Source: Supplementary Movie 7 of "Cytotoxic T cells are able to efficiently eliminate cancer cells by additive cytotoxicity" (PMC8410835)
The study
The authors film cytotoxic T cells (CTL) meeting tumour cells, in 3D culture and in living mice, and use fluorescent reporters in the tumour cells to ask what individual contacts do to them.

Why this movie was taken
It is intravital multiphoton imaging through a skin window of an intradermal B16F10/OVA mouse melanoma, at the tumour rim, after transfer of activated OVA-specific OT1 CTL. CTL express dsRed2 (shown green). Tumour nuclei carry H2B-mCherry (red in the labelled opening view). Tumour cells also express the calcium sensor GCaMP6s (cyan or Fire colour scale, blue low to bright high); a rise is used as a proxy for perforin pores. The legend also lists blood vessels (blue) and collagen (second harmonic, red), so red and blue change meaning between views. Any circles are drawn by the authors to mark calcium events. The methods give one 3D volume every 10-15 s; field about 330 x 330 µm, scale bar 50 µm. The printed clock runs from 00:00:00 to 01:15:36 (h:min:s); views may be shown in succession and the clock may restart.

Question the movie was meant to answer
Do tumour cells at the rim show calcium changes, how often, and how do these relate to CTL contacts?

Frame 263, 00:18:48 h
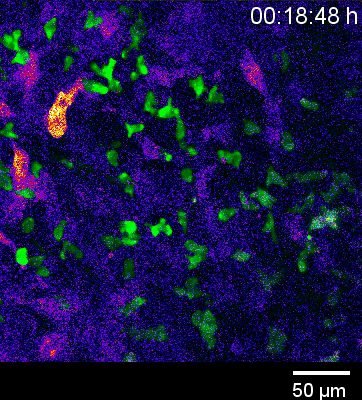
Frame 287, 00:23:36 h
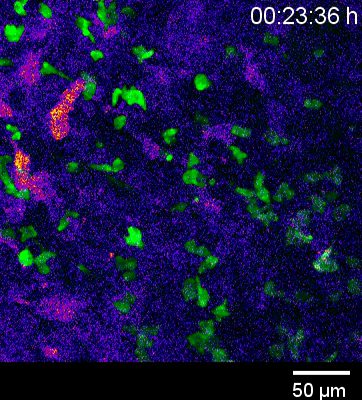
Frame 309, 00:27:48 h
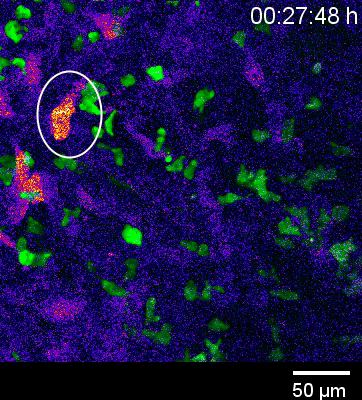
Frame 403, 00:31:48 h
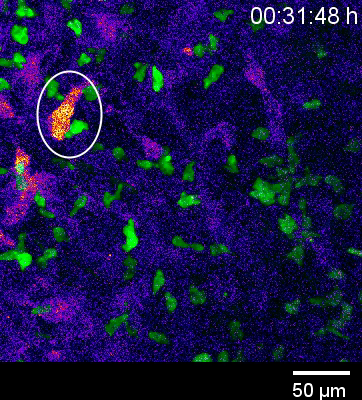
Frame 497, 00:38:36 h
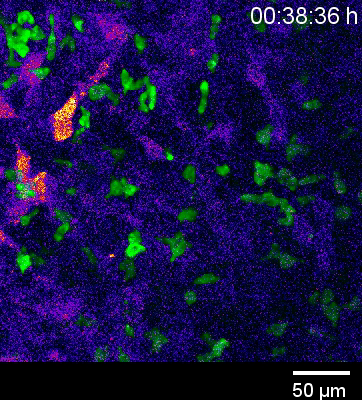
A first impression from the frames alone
One tumour cell fires a long train of short calcium spikes and keeps its outline. Seen: GCaMP6s spikes lasting one or two volumes recur at about 16:00, 29:48-30:00, 32:00, 45:24, 51:24, 54:36, 58:36, 1:00:36, 1:02:12 and 1:07:48. They ride on slower swings, each is followed by a fall, and bright neighbours do not change in step. The cell shows no blebbing or fragmentation by 1:15:36. Known: perforin hits can be sublethal, and B16 cells in liver also show influxes under 30 s without CTL. Inference: the cell is either an intrinsic oscillator or a serially hit survivor. Some spikes occur with CTL only at its process, so I lean towards intrinsic firing. If so, counting calcium events as hits would overcount in such cells.

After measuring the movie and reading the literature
One tumour cell flashes calcium repeatedly without bursting
In a living mouse melanoma, one tumour cell with killer T cells nearly always beside it gave nine brief calcium flashes in an hour without visibly breaking up, and the movie cannot say whether the T cells or the cell itself caused them.

The cause of these spikes cannot be settled here: no recording without CTL or without perforin was available, and the one test possible, spike times against CTL coverage, was inconclusive.

The observation itself holds for one cell in one movie. Nine spikes stand more than three robust deviations above the cell's own running median: 16:00, 30:00, 45:24, 51:24, 54:36, 58:36, 60:36, 67:48 and 74:48; 32:00 and 62:12 are weaker. Where sampling is 12 s they stay above half height for at most 24-36 s; elsewhere sampling is 24 s. Fast variation is 17% of this cell's mean against 2.5% in pooled bright tissue and does not follow lateral shift. Against this, 74:48 is shared with two neighbours, 54:36 with two dim regions, and the trace correlates -0.54 with a background that itself varies by only 2%, possibly through display normalisation. Axial movement of this cell is not formally excluded, as no reference channel is shown. The outline holds across each spike, but the cell slowly becomes compact and dimmer. No fragmentation is seen by 75:36.

CTL are nearly always close. Seven of nine spikes have CTL within about 7 um of the soma; two (16:00, 74:48) do not, but none lacks CTL near the whole cell including its process. At 16:00 one CTL sits only near the far end of the process. CTL touch the body at 30:00 and 32:00, where the authors circle the cell. A first contact test suggested enrichment but was biased; the corrected one gives p 0.40 at the spike, 0.13 one sample before and 0.034 two samples before, uncorrected.

The source paper contains both explanations. Perforin-dependent events last 30 s at the median and 90% are survived, repeated events in single cells are plotted, and most in vivo events were CTL-associated. Yet Supplementary Fig. 3c shows brief spontaneous spikes without CTL, and PMC7681101 reports influxes under 30 s in B16 liver tumours without CTL. Movies 8 and 2 also show repeated peaks, without telling the cause.

My reading is a real but known kind of event. Spontaneous-type firing (about 45%) is barely ahead of serial hits or a mixture (about 40%). The warning about overcounting is reasonable for this cell but untested, and I claim nothing about other rim cells.

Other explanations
1. Serial sublethal perforin hits, or hits mixed with spontaneous spikes: about 40%. For: the authors circle this cell from 27:48 to 34:36; CTL touch or cross the body at 30:00 and 32:00; 7 of 9 spikes have CTL near the soma; source events are perforin-dependent in culture and 90% survived. CTL coverage two samples before spikes is 72 against 56 px expected (p 0.034; 81 against 68, p 0.053 after 28 min), uncorrected over many tests. Against: no enrichment at the spike itself (60 against 56, p 0.40) or clear enrichment one sample before (68 against 56, p 0.13); soma free of visible CTL at 16:00.
2. Stressed or injured cell, light damage or sensor overexpression: about 12%. For: high baseline from the first volume, later dimming and compaction. Against: no fragmentation. Untested.
3. Motion, focus or display artefact: about 3% for the train as a whole. Against: cell-specific, shift-independent. For: shared rise at 74:48, background correlation -0.54, and no reference channel to exclude axial movement of this cell.

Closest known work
PMC8410835 (source, opened; passages and figures above): nearest. Same cells and sensor; repeated, mostly survived perforin events, and brief spontaneous spikes without CTL. PMC7681101 (opened, passages): B16 in mouse liver, spontaneous influxes under 30 s without CTL, prolonged influxes over 30 s with CTL, accumulated signal 446 s against 35 s in 30 min. Differs: liver, Twitch2B sensor. PMC13670589 (not opened): stages of B16 killing. What is left as new is only the measured hour-long train in one rim cell and its inconclusive contact test.

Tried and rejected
A fixed box missed the drifting cell; replaced by a tracked mask. A first contact test gave CTL enrichment (p 0.02 at and before spikes; 0.018 and 0.035 after 28 min), but it counted overlay on the cell, which is easier to detect when the cell is dim; counting CTL outside the cell only left p 0.13 and 0.034 one and two samples before. A regular rhythm was rejected. Fig. 6g Edge and Supp. Fig. 6c as this very cell were rejected by shape and setting. Searches on tumour and melanoma calcium oscillations gave no closer paper.

